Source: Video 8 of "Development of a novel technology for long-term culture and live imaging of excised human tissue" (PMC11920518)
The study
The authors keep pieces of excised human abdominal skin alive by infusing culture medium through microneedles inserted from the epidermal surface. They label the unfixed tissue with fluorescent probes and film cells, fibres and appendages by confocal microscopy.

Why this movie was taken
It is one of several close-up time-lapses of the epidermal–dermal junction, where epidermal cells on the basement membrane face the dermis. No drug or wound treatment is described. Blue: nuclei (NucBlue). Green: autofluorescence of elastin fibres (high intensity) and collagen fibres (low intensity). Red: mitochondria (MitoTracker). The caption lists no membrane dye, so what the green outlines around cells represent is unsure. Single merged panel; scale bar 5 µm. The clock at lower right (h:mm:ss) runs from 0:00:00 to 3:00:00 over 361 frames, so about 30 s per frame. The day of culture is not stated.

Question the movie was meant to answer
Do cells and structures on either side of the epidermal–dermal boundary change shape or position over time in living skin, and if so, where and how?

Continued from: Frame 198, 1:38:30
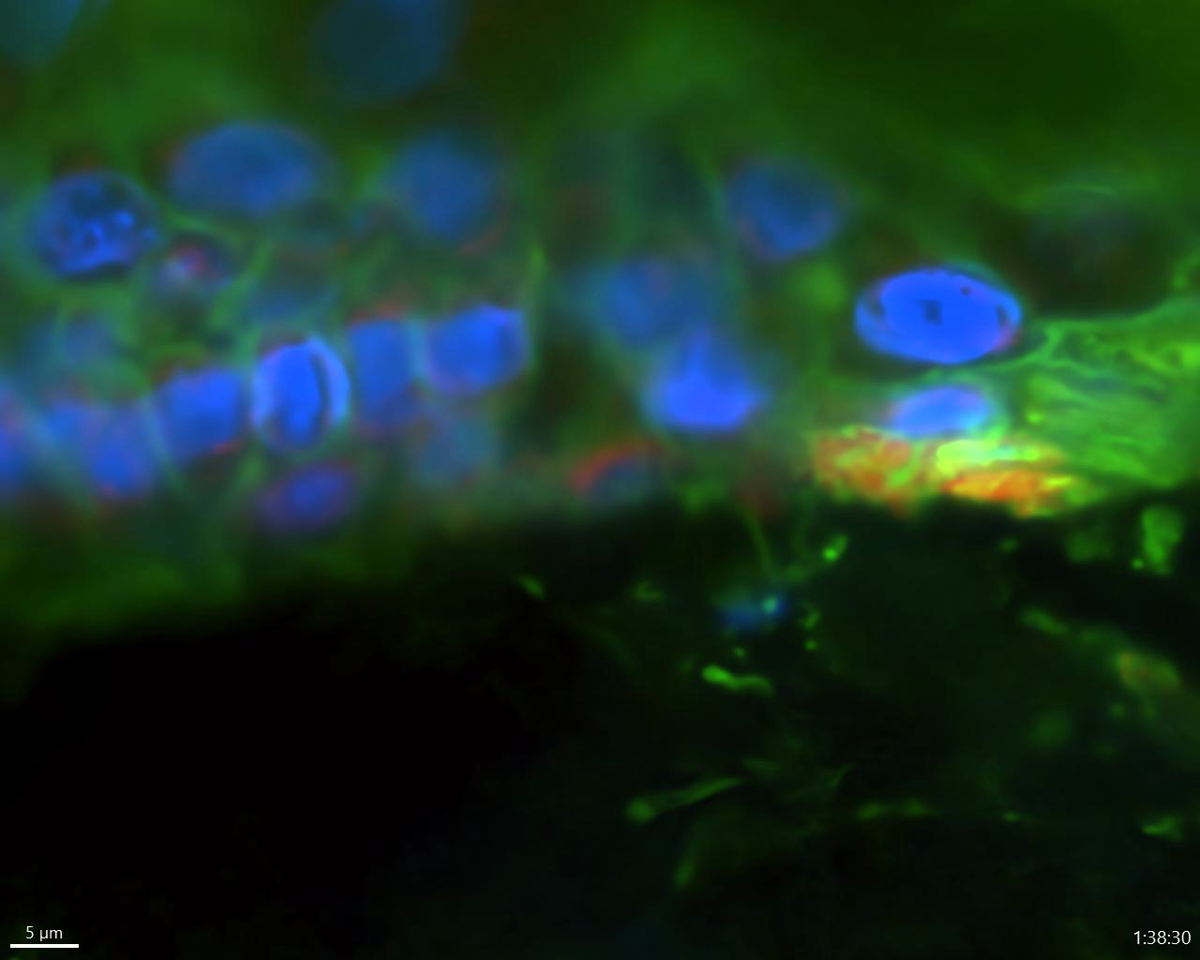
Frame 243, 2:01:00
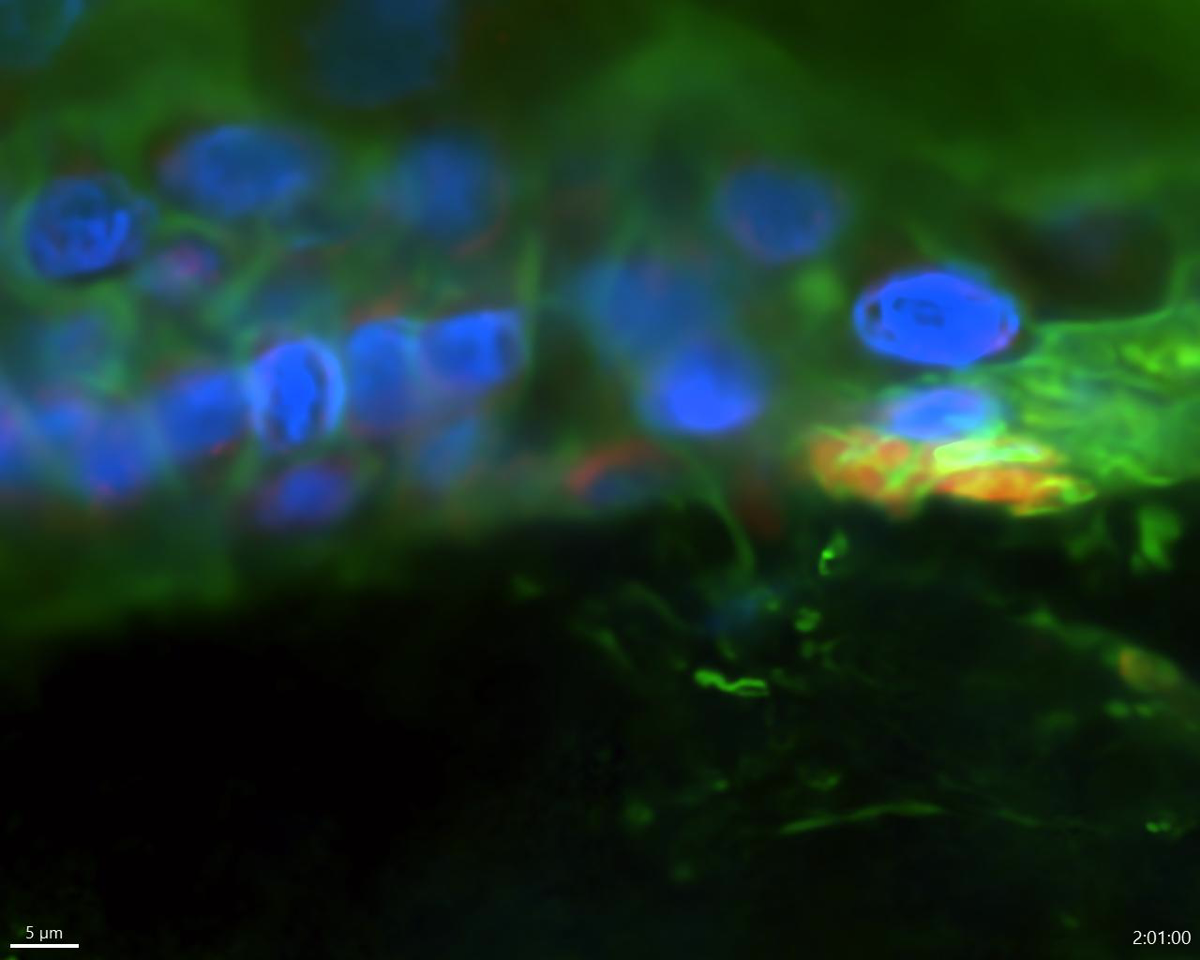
The strand hanging from the basement membrane sweeps steadily sideways below the basal row. It has been in view throughout this interval and its middle shifts by about 1.5 µm at roughly 0.07 µm per minute. Its side branch, the bright hook beside it and the nearby basal nucleus all move 0.3 µm or less, so the strand moves relative to its surroundings rather than with the tissue. It could be bending, being drawn by an unlabelled cell, or lie obliquely and slide through a section that is slowly changing depth.

At about 1:49 the merged NucBlue body beneath it loses its compact signal within about a minute, becoming a broad, faint patch. Its peak falls by about 40% but the summed signal by much less, so the stain spreads or blurs more than it vanishes. Sharp fibres around it stay sharp; a sudden local displacement out of focus or the collapse of a dead remnant could both do this.

The MitoTracker-rich patch beside the strand becomes larger and extends further below the junction. The deeper fibre, about 11–12 µm long, shows as one piece or as segments in different frames, so its length is not changing.

Keratinocytes keep their neighbours and none divides. The bar-like nucleus is unchanged after about 110 minutes.

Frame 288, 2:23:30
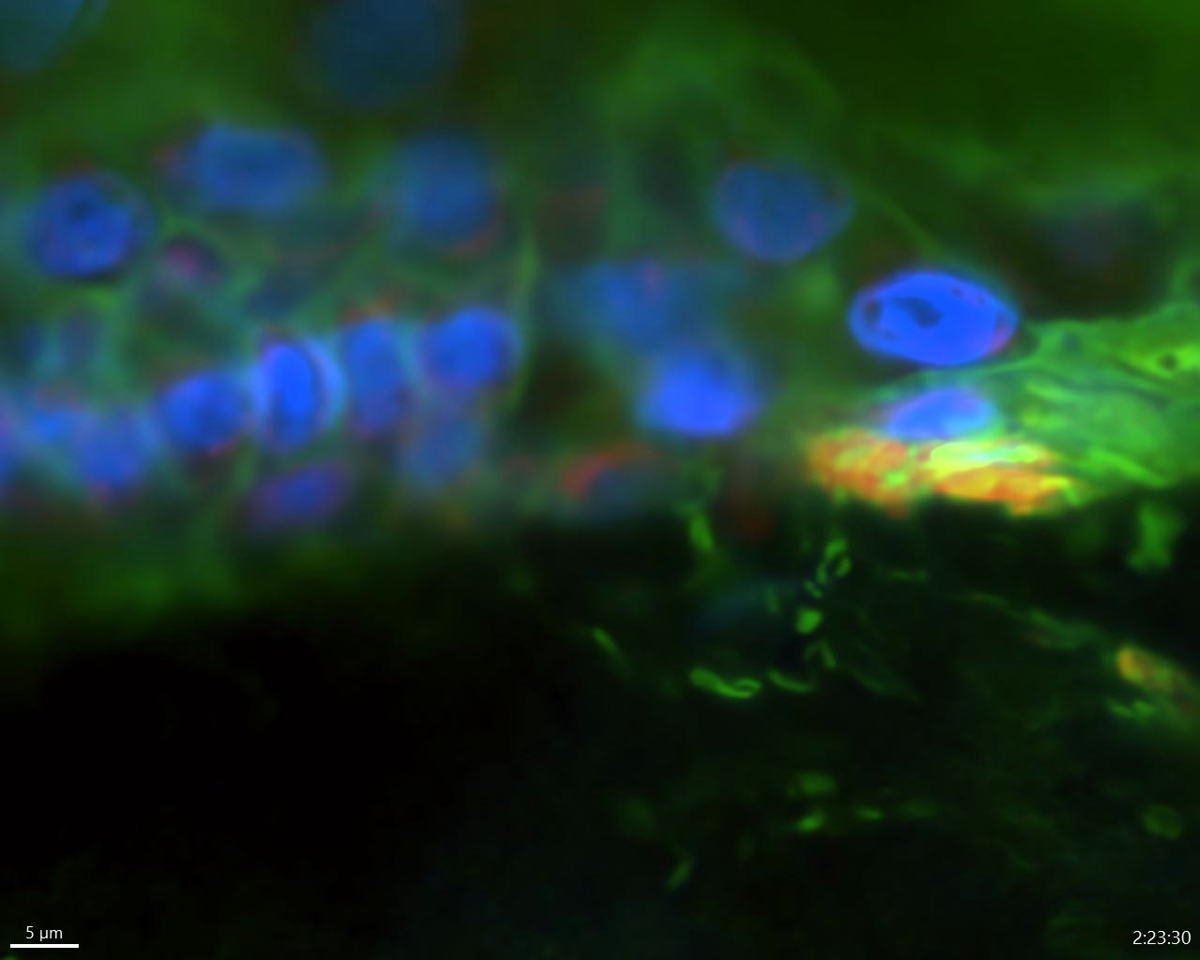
The strand continues its sideways sweep and then changes form. Between 2:01 and 2:17 its middle moves another 1.5 µm, a little faster than before. From about 2:18 its junction end brightens into a short, thick segment while the lower part dims, and the bright segment begins to advance into the dermis. Neighbouring fibres again hardly move. A fibre bending into the section near its anchorage could brighten like this, as could a thickening or bunching strand; elastin assembly in minutes is unlikely.

The NucBlue patch beneath it stays broad and faint, with an autofluorescent spot at its edge. The MitoTracker-rich patch persists just under the junction and shifts the same way as the strand, which raises the possibility of a linked cell process but does not prove it.

The epidermis stays anchored: basal keratinocytes drift less than 0.5 µm, keep their neighbours and do not divide. The bar-like nucleus keeps its average form after about 135 minutes, favouring a folded or lobed nucleus over metaphase, though arrest remains possible. The large nucleus slowly gains a broader dark area, possibly a nucleolus or chromatin-poor region sampled differently.

MitoTracker in the basal row levels off at about 60% of its starting value, while the patch around the elastin-like fibres keeps brightening.

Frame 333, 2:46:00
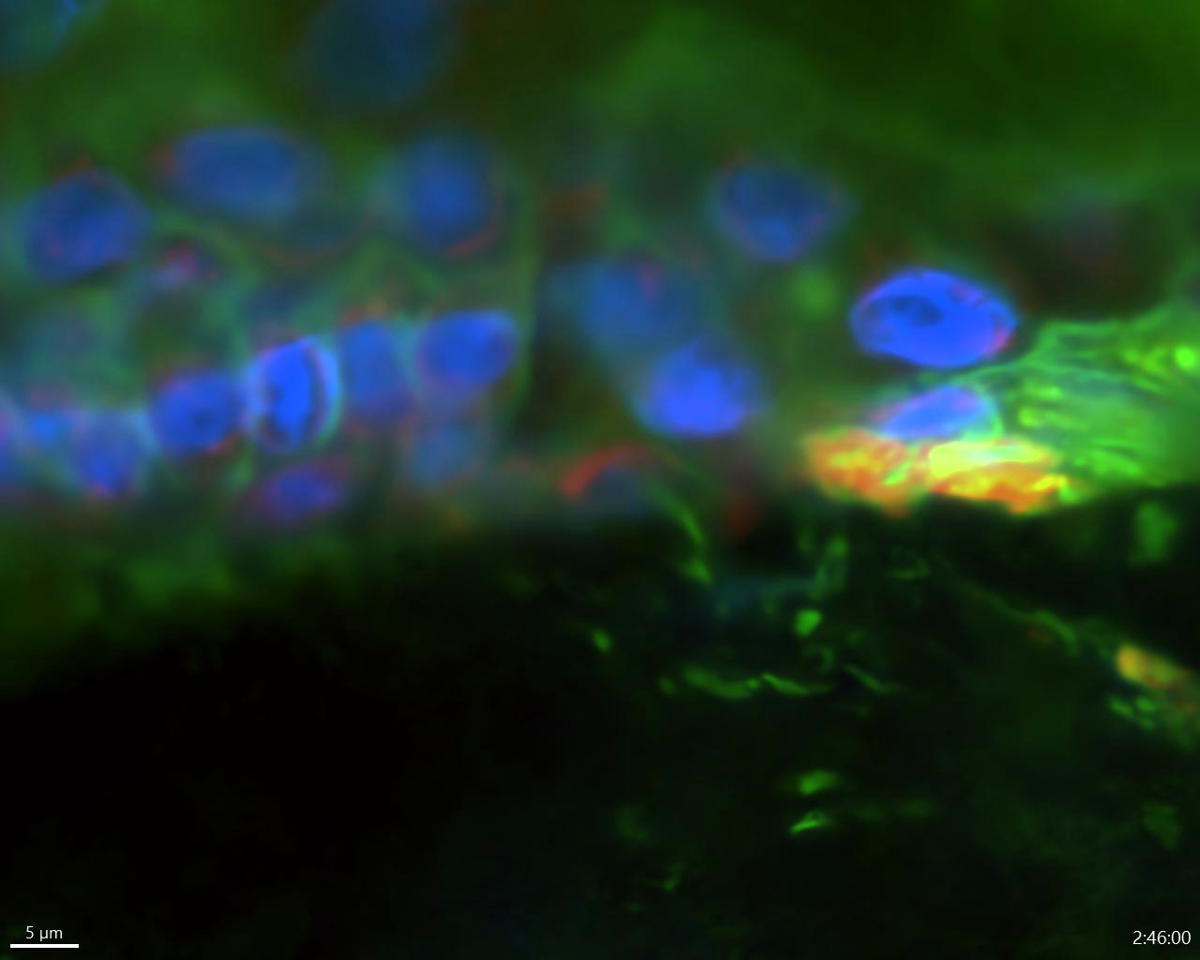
The strand from the basement membrane reaches deeper into the dermis. Its bright end advances about 3 µm away from the junction between roughly 2:21 and 2:44, then stops. By about 2:40 the gap above it fills, so that an autofluorescent line again runs from the junction to the bright end, with a fainter continuation toward the NucBlue patch. Its sideways sweep also ends: it now lies about 5 µm from its place at 1:25. Extension with refilling suggests one continuous fibre or process moving or bending through the section, not degradation and rebuilding. No labelled cell is seen pulling it, and its nearest neighbours, the hook and side branch, scarcely move. The MitoTracker-rich patch still flanks it.

A thin fibre also runs intermittently from the NucBlue patch toward the bright hook. It comes and goes between consecutive frames, so it is present but near the limit of what the section shows.

Basal keratinocytes keep their neighbours and none divides. The cell with bar-like chromatin has gone about 155 minutes without separating chromosomes, and its average shape is unchanged. In living mouse skin made ischaemic, some metaphase cells stopped dividing (PMC5033459), so arrest in cultured tissue cannot be dismissed, but a folded nucleus remains likelier.

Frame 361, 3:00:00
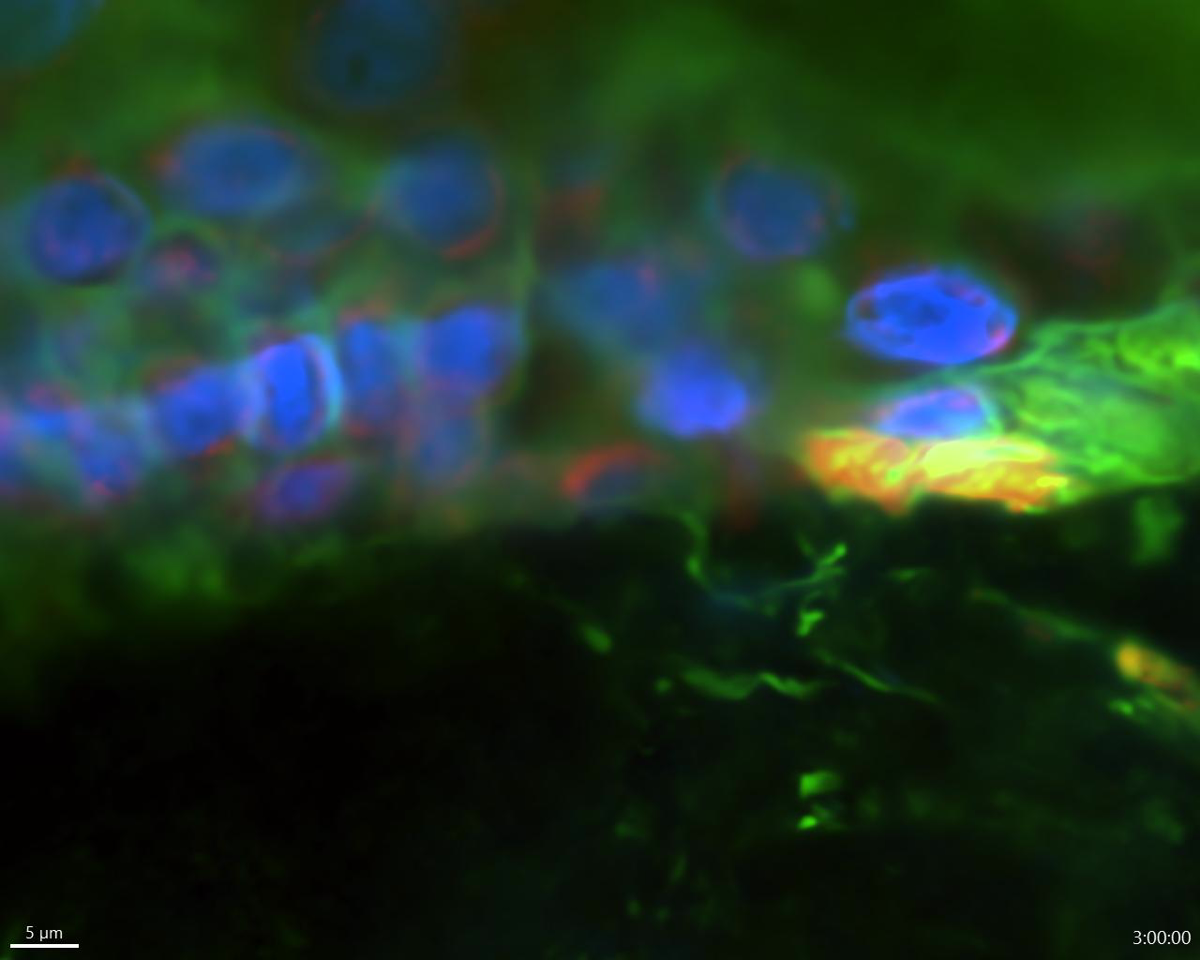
The boundary comes to rest: the epidermis keeps its order, and the strand beneath it stops moving. In these 14 minutes the strand and its bright end shift by less than 0.5 µm. It now forms a link from the basement membrane to a fine fibre that runs toward the bright hook, so separate-looking pieces probably belong to one branching fibre system. Candelabra-like elastic fibres inserted into the basement membrane have this layout in human skin (PMC11621341), although no fibre marker was used here.

Farther along the dermis, a slanting strand is well displayed at about 2:54, ending at a body that carries both strong autofluorescence and MitoTracker signal. It may be a cell lying along a fibre, but the two signals could also share one autofluorescent source. A short segment below the NucBlue patch lengthens in view to about 9 µm.

Keratinocytes keep their neighbours, and none divides or leaves the basal layer. The bar-like nucleus has kept its form for about 170 minutes, so a folded nucleus remains likelier than mitosis, although arrest is not excluded.

MitoTracker in the basal row has recovered slightly, which argues against a steady collapse of mitochondria. The signal is not proof of energized cells, because MitoTracker dyes also label other structures (PMC10917768).

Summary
The epidermal–dermal junction joins two tissues with different mechanics. Keratinocytes form a cohesive sheet, normally held together by desmosomes and to the basement membrane by hemidesmosomes, above a looser collagen and elastin network.

In the first 31 minutes the dermis moves 4–6 µm toward the epidermis while epidermal nuclei move about 1 µm. The shift slows steadily and is almost over by 1:00, like a soft matrix relaxing. Several nuclei change profile, and the cell with the compact MitoTracker-rich mass leaves view, so part of the motion is in depth.

From about 1:10 change becomes local. A strand appears between the basement membrane and a pair of small NucBlue bodies, rearranges at about 1:20, sweeps about 5 µm sideways until about 2:40, and extends its bright end about 3 µm into the dermis between 2:21 and 2:44. The NucBlue bodies merge at about 1:25 and spread into a faint patch at 1:49. Keratinocytes keep their neighbours; no completed division, detachment or clear nuclear fragmentation is seen. MitoTracker in the basal row falls by about 40% by 2:00 and recovers a little, while the patch around the elastin-like fibres brightens by about three quarters.

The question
The movie answers it well for where and less well for how. Position and shape change on both sides, but unequally: the epidermis drifts as a sheet, the dermis first settles toward it, and then one strand moves on its own. The authors' caption titles the movie movement of an elongated structure of the basement membrane; this strand is the likeliest candidate. Its neighbours move 1 µm or less during the sweep, and its abrupt changes have no counterpart elsewhere, so drift or tilt of the whole tissue is a poor explanation.

A single optical section cannot separate bending or cell-driven pulling from an oblique fibre sliding through the section. Fine chromatin texture and thin fibre connections flicker from one frame to the next, so only changes lasting many frames count as events.

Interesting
1. The strand sweeps at about 0.06 µm per minute beside a MitoTracker-rich patch that emerges with it and shifts about 2–2.5 µm the same way. A cell process may be moving the fibre, or both may ride on matrix out of view. Confidence in the movement within the section is high; in a cellular cause, low. Volume imaging with a membrane dye, a fibrillin or collagen VII label, and a myosin inhibitor would help.

2. The paired NucBlue bodies merge, then lose their compact signal within about a minute while fibres around them stay sharp. They could be a dead-cell remnant collapsing or a lobed nucleus slipping out of focus (low confidence either way). Volume imaging with a viability dye and an immune-cell marker would decide.

3. One basal nucleus keeps bar-like chromatin in a pale rim for about 170 minutes. A folded or lobed nucleus is likelier than arrested mitosis (moderate confidence). Volume imaging, followed by lamin and phospho-histone H3 staining of the same cell, would decide.

4. MitoTracker-rich patches around elastin-like fibres beneath the elongated nucleus brighten while the basal row fades. Mitochondria in a cell hugging the matrix, dye held there or rising autofluorescence could explain it (low to moderate confidence in a cell). Imaging before dye loading and a depolarizing control with a potential-sensitive dye would help.

